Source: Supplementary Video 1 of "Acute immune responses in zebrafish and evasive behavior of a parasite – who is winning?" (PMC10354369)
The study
The authors infect zebrafish larvae with the ciliated skin parasite Ichthyophthirius multifiliis (white spot disease). They measure parasite load, parasite size and immune gene expression, and image neutrophils and macrophages in live larvae.

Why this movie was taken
It is a high-resolution confocal view of host immune cells and one live parasite in an anaesthetised, agarose-embedded 5 dpf larva, from the imaging done about 5 hours after infection. The larva is double transgenic: MPX:GFP marks neutrophils (green) and Mpeg:mCherry-CAAX marks macrophages (red). Panels: neutrophils top left, macrophages top right, bright field (where the parasite is seen) bottom left, overlay bottom right. Frames are maximum projections of 30 µm stacks (25 steps), 4 stacks per minute. The printed clock runs from about 00:10:42 to 01:00:43, about 50 min if read as h:min:s; the caption says 20 min, so the duration is uncertain. Scale bar 20 µm. The authors added numbered arrows.

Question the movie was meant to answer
How do neutrophils, macrophages and the parasite each behave over time when they are close together in the larva?

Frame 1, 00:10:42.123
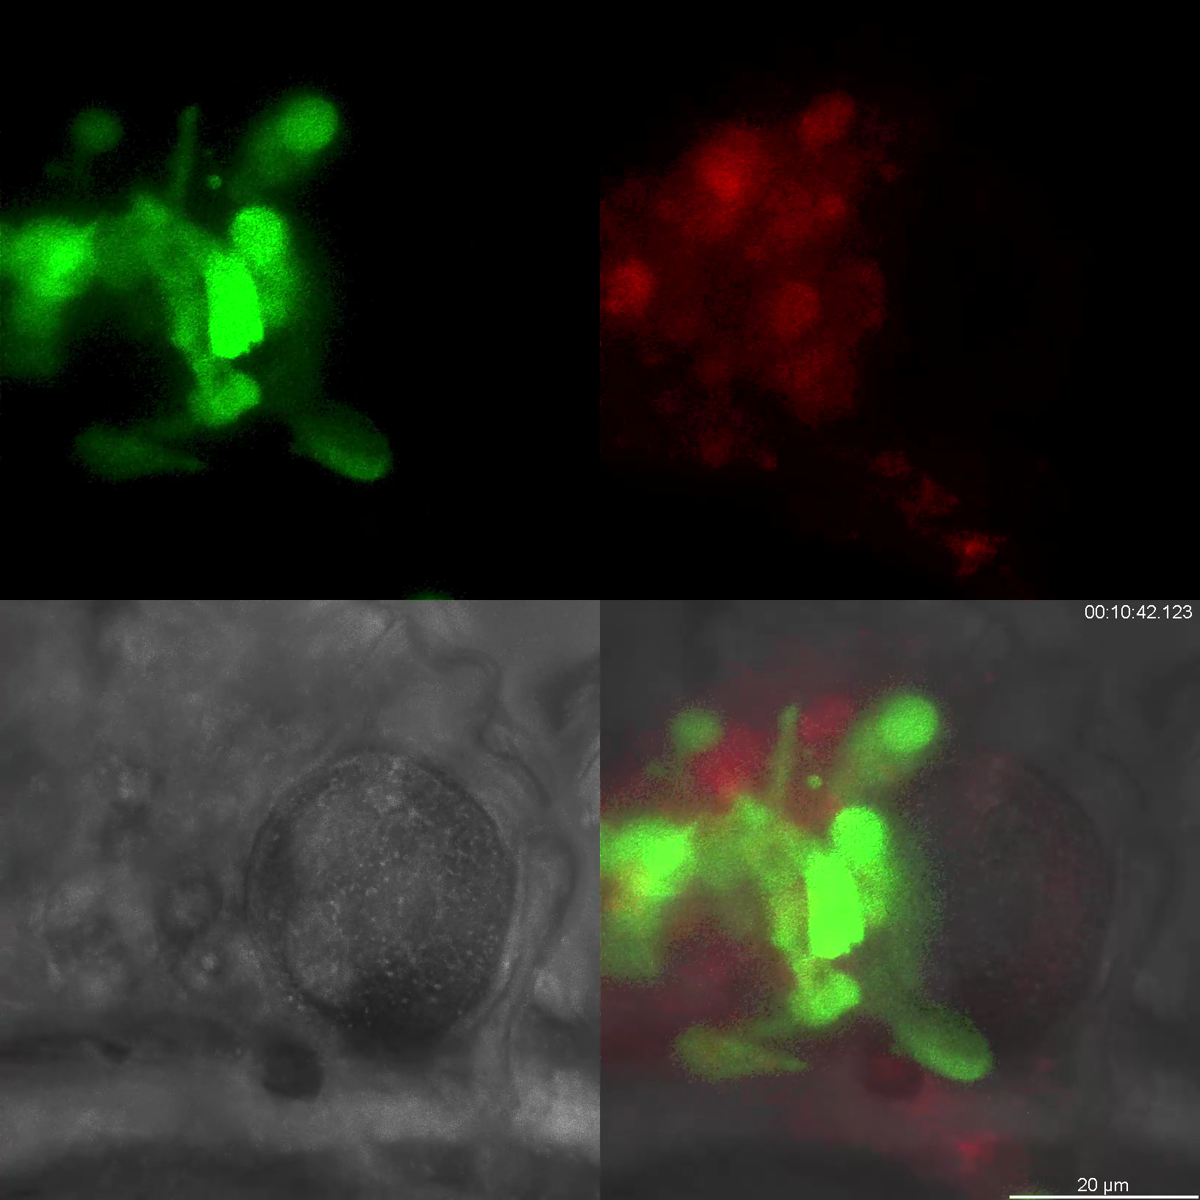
A young *Ichthyophthirius* has settled in the skin of a larva that, at 5 dpf, must rely on innate immunity because it does not yet have a working adaptive response. The infective theront bores into the epidermis, rounds up and becomes a feeding trophont; from other work, it normally keeps turning in its pocket, driven by cilia. Here it is a granular, smooth-edged sphere about 29 µm across, closely bordered by host tissue and apparently intact.

Damaged epithelium, and probably parasite products, release cues that draw in neutrophils, which arrive fast and carry antimicrobial granules, and macrophages, which engulf debris and shape inflammation. The parasite is far too large for either cell to swallow, so the movie asks what they do instead.

About five hours into infection, recruitment is already under way. MPX:GFP neutrophils crowd along one flank of the parasite, some rounded, others elongated with a blunt end and a tapered tail, as in crawling cells, though one frame cannot show direction. Mpeg:mCherry macrophages occupy the same side as a diffuse, overlapping group, with irregular fragments beyond it. The far flank has almost no labelled cells, so the response is lopsided. Because these are projections through 30 µm, overlap does not prove contact.

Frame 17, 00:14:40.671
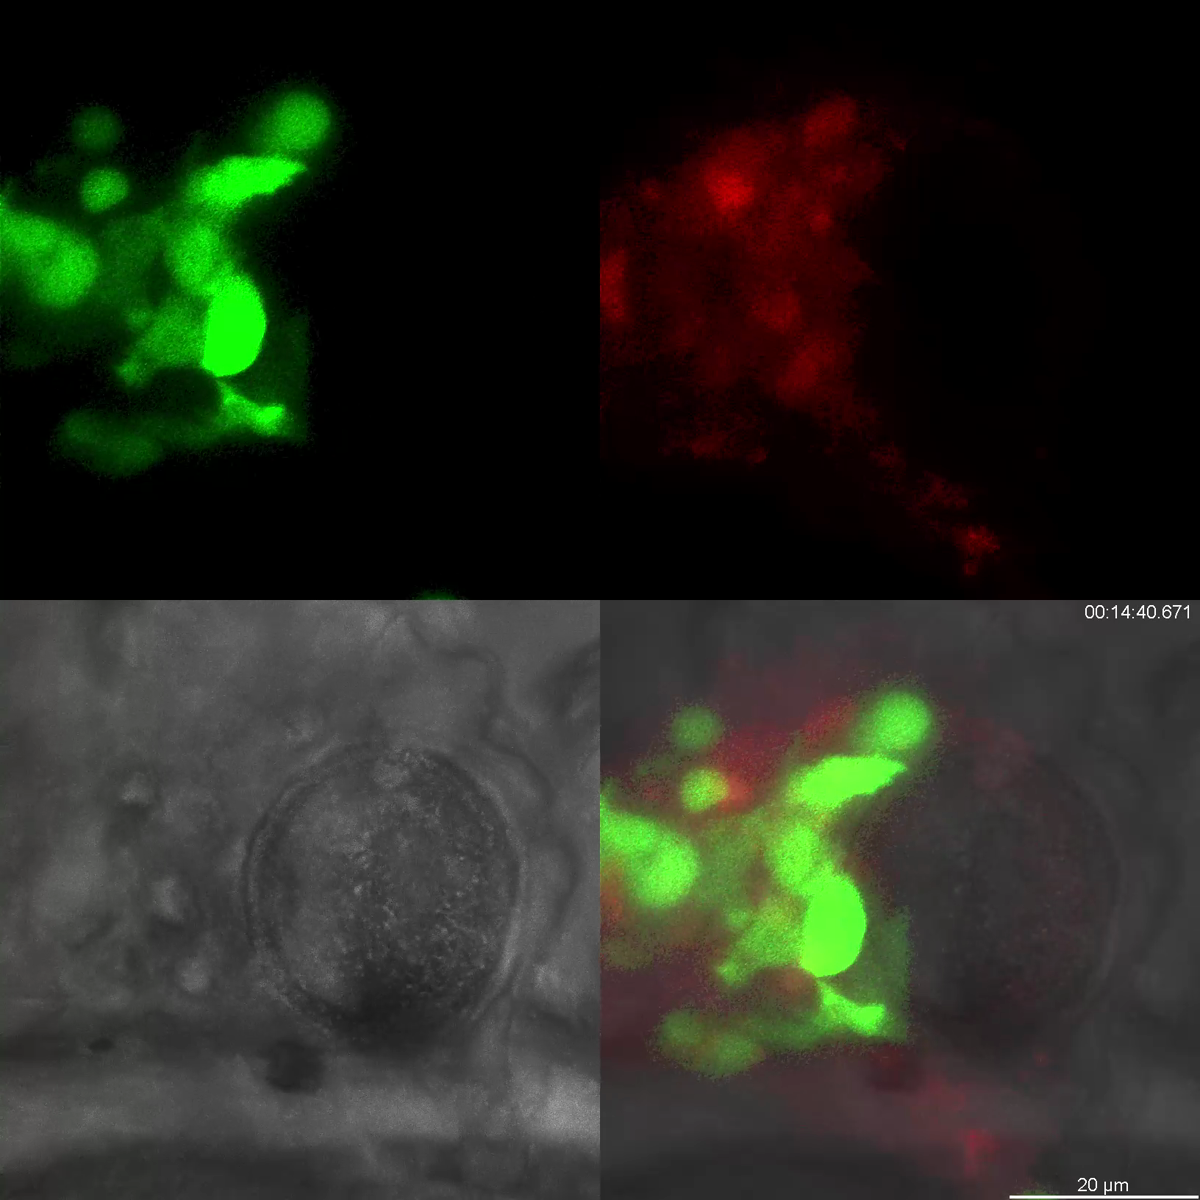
Over about four minutes, the neutrophils constantly remodel while most of the crowd stays on the same flank of the parasite, so they are patrolling or probing rather than spreading around it. A brightly labelled MPX:GFP cell holds its place at the border but shifts between tapered and oval, and late in the interval an elongated neutrophil appears at the upper flank within about a minute. A dim neutrophil, probably a single cell, withdraws, then spreads about 10 µm across the parasite's lower part in under a minute. Around 12:56–13:11 it sits as an oval detached from the crowd in projection, then draws back to it, so a whole cell can leave and return. Such speed fits actin-driven protrusion and myosin-driven retraction, though the turning parasite could also be dragging or displacing cells. Some straight cell edges probably reflect movement during the stack.

The Mpeg:mCherry macrophages shift only slightly, suggesting a slower, more settled role. The parasite keeps its outline while its granules rearrange, consistent with a live cell rotating in place or streaming internally, with no visible damage from the neutrophils.

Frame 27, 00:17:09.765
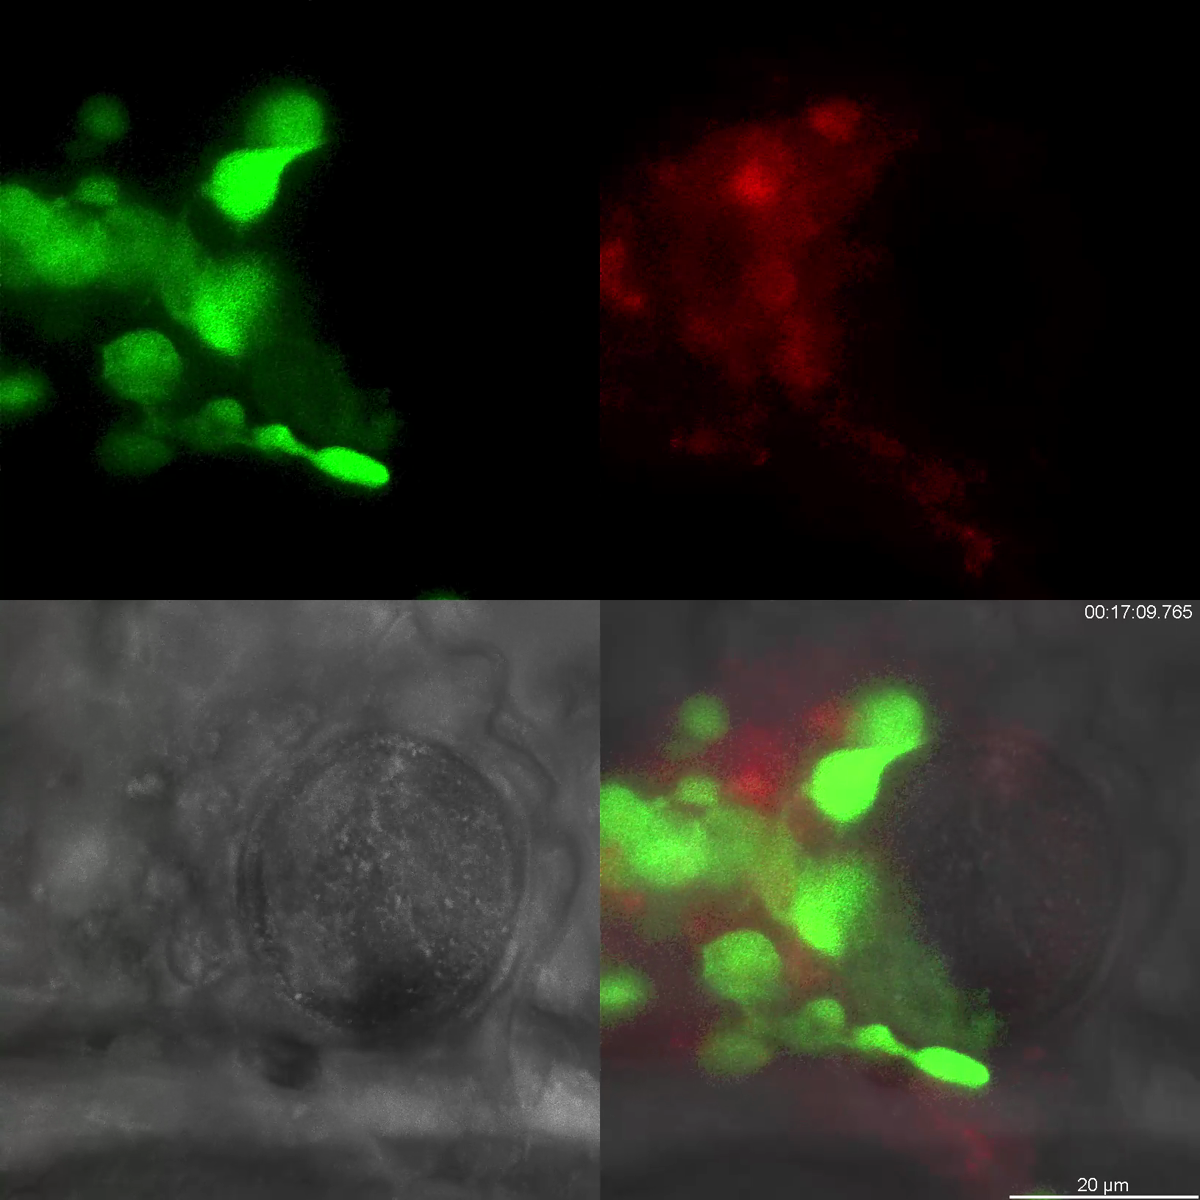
A neutrophil has begun to crawl around the parasite's lower edge, so the neutrophils are no longer only probing from one flank, as I suggested earlier. Its front first sends out a thin spike, then a broad, dim protrusion. The brighter body follows and lengthens, ending with a narrow, beaded tail. The front advances about 12 µm in 2.5 minutes, a typical neutrophil crawling speed. This sequence suggests actin pushing the front and myosin squeezing the rear forward through tight tissue. Dragging by the parasite is less likely, because neutrophils higher on the flank are not carried along.

A dim neutrophil spreads a thin sheet over the parasite's lower part in projection, perhaps probing its surface. The upper neutrophil rounds up and tapers again in place, while the bright border cell becomes angular and dims late, perhaps by thinning or leaving the imaged depth.

Mpeg:mCherry macrophages shift only a few micrometres. The parasite's granules keep rearranging inside an intact outline, so closer neutrophil coverage has not visibly harmed it.

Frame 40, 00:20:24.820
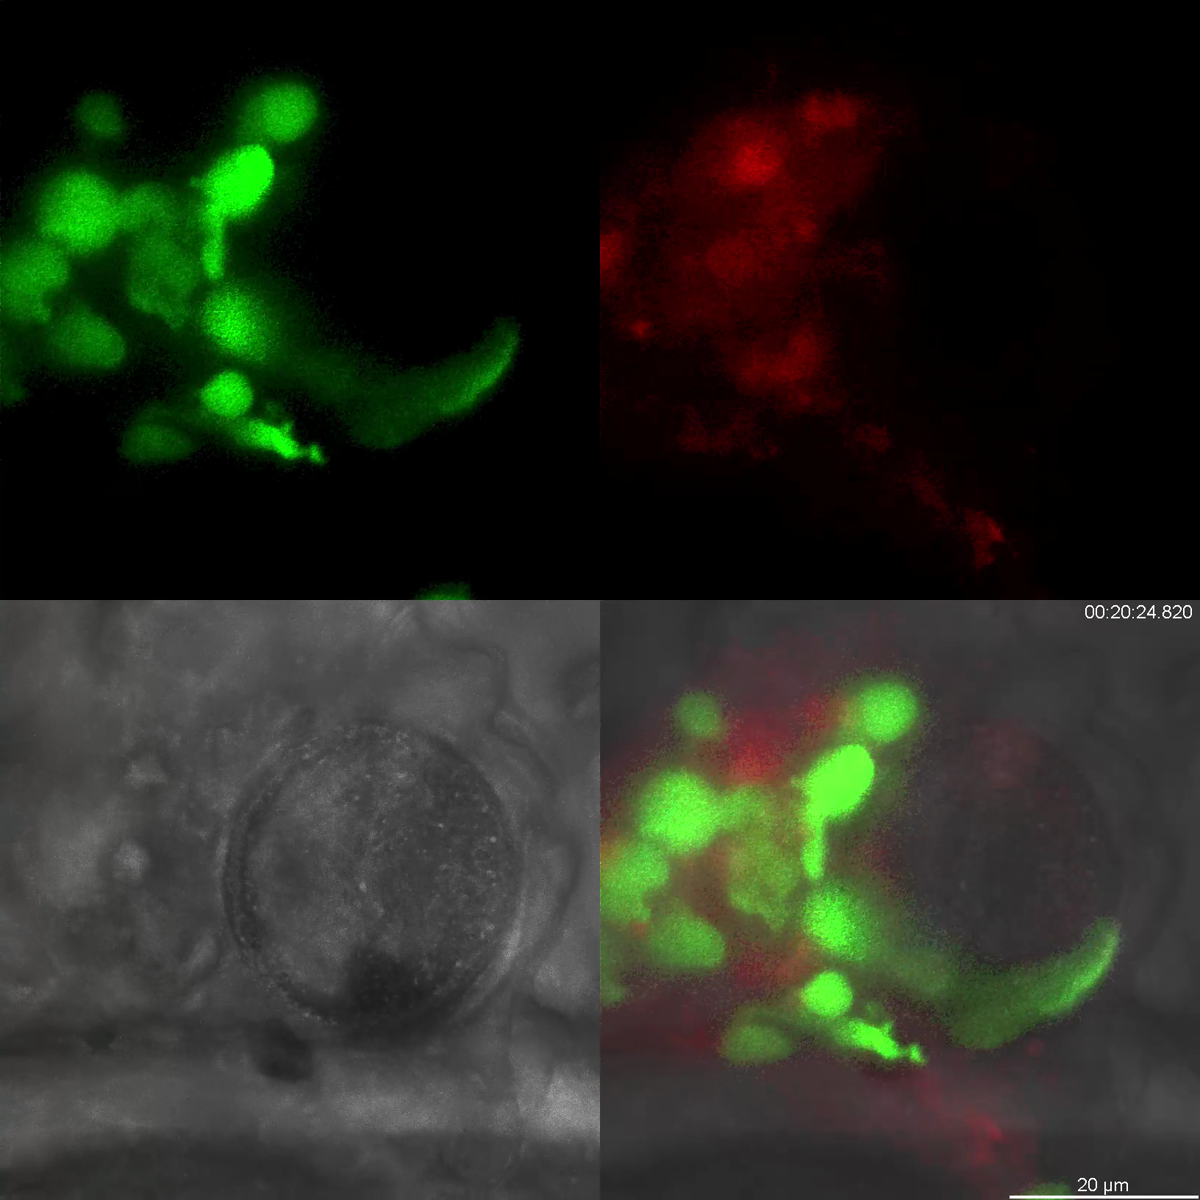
A dim neutrophil now wraps around the parasite's lower margin toward the almost empty far flank. Its thin front runs about 14 µm along the curved border in the first 1.5 minutes, then nearly stalls. Its rear rounds up and separates from the crowd, so this is a whole cell moving, not just a long protrusion. It ends as a crescent moulded to the parasite's edge, with a brighter rim that may be thicker or folded. Actin-driven spreading along the parasite or its pocket wall probably explains this. The turning parasite could help pull it, but the bright neutrophil beside it goes the opposite way.

That corrects my last note: the bright neutrophil did not continue around the parasite but retreated within a minute, and the dim sheet was probably a separate cell.

At the border, neutrophils repeatedly touch and part in projection, and the upper one extends a process toward its neighbour. Mpeg:mCherry macrophages stay largely in place, and the parasite's granules still rearrange within an intact outline.

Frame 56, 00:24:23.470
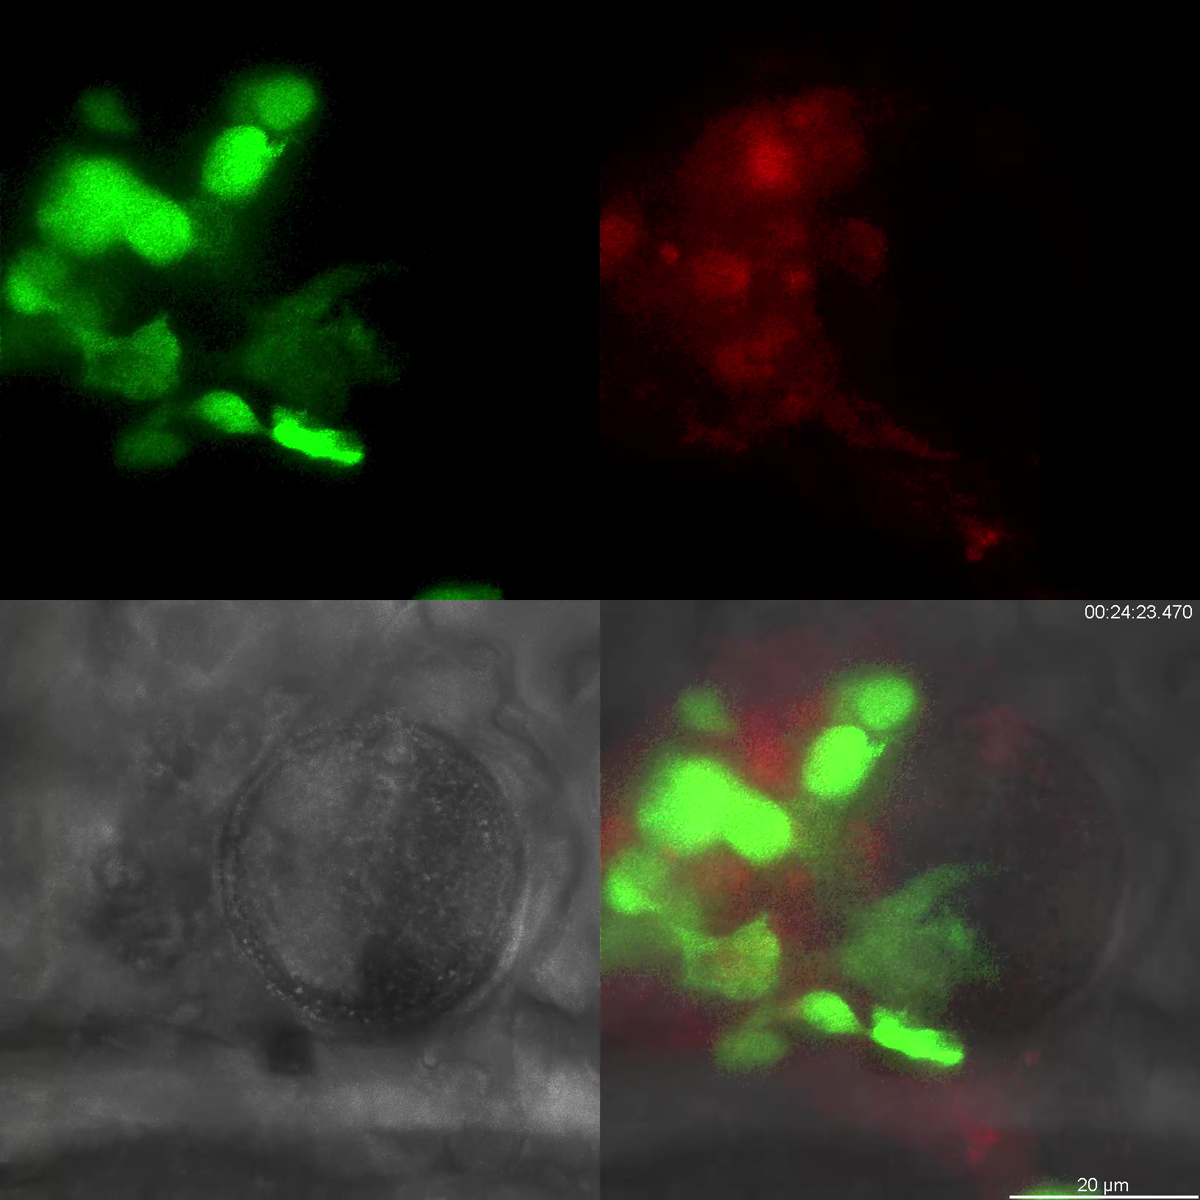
The neutrophil that had wrapped toward the nearly empty far flank does not stay there. Within 45 seconds its front collapses and the cell bunches up at the parasite's lower margin with one bright end. A dim MPX:GFP sheet then spreads over the parasite and stretches into a thin stalk with a widened tip. The tip advances about 9 µm in 45 seconds, then the whole process draws back into a broad, ragged sheet. The sheet and the fading oval may be two arms of one neutrophil competing for actin and membrane, but they could be separate cells. Such rapid reversals suggest searching without firm attachment, though parasite motion could also shear a process loose.

At the border, a rounded neutrophil backs about 12 µm into the crowd, so closeness to the parasite does not hold every cell. Another flattens along the lower margin. Mpeg:mCherry macrophages stay mostly anchored, but one lobe now bulges at the parasite's edge and a thin streak shows more clearly below. The parasite remains intact, its granules still shifting.

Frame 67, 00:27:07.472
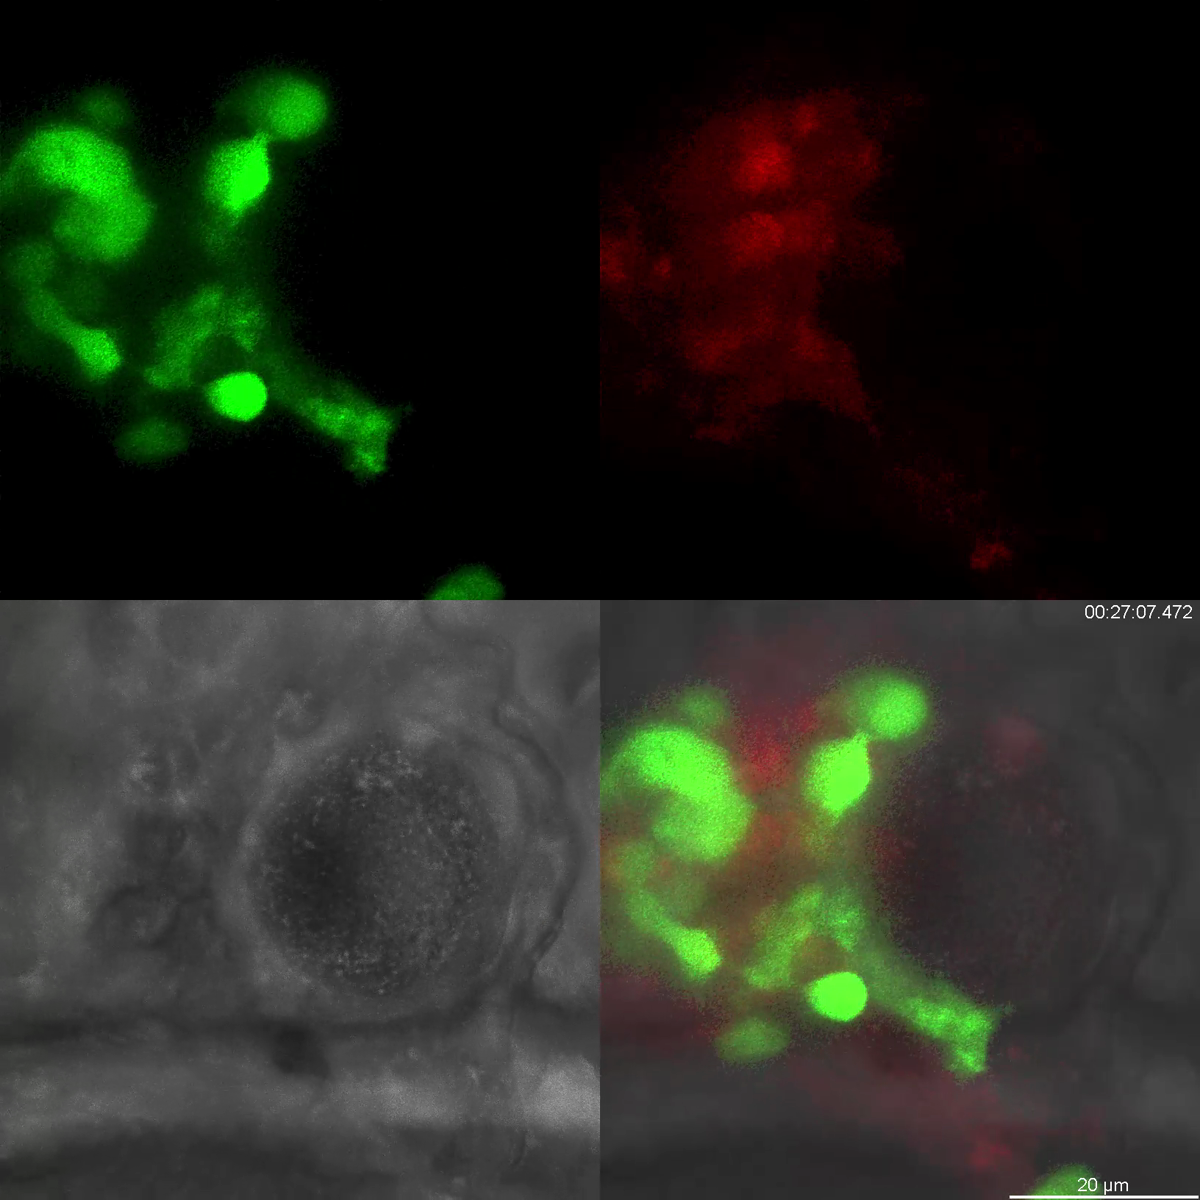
The neutrophils are trading one protrusion for another rather than building a stable layer around the parasite. The brightly labelled MPX:GFP cell flattened along the lower margin stretches forward about 8 µm in 30 seconds, trailing a thin beaded tether. It then backs up about 11 µm over the next minute and a half and ends as a ball, as expected when rear contraction gives way to loss of polarity. Ahead of it, a second bright front remains, tethered to the crowd by a dim stalk. This is probably the sheet-forming neutrophil redirecting its protrusion as its arm over the parasite shrinks, although a piece shed by the retreating cell is possible.

Deeper in the crowd, a neutrophil appears to stretch toward the border, then shorten again, while the bright pair curls and shifts away late. Mpeg:mCherry macrophages stay put but extend a wedge along the parasite's border, their clearest shape change yet.

The parasite looks smaller, but surrounding tissue also changes focus, suggesting a depth shift rather than shrinkage; that shift may also hide part of the sheet. It shows no rupture.

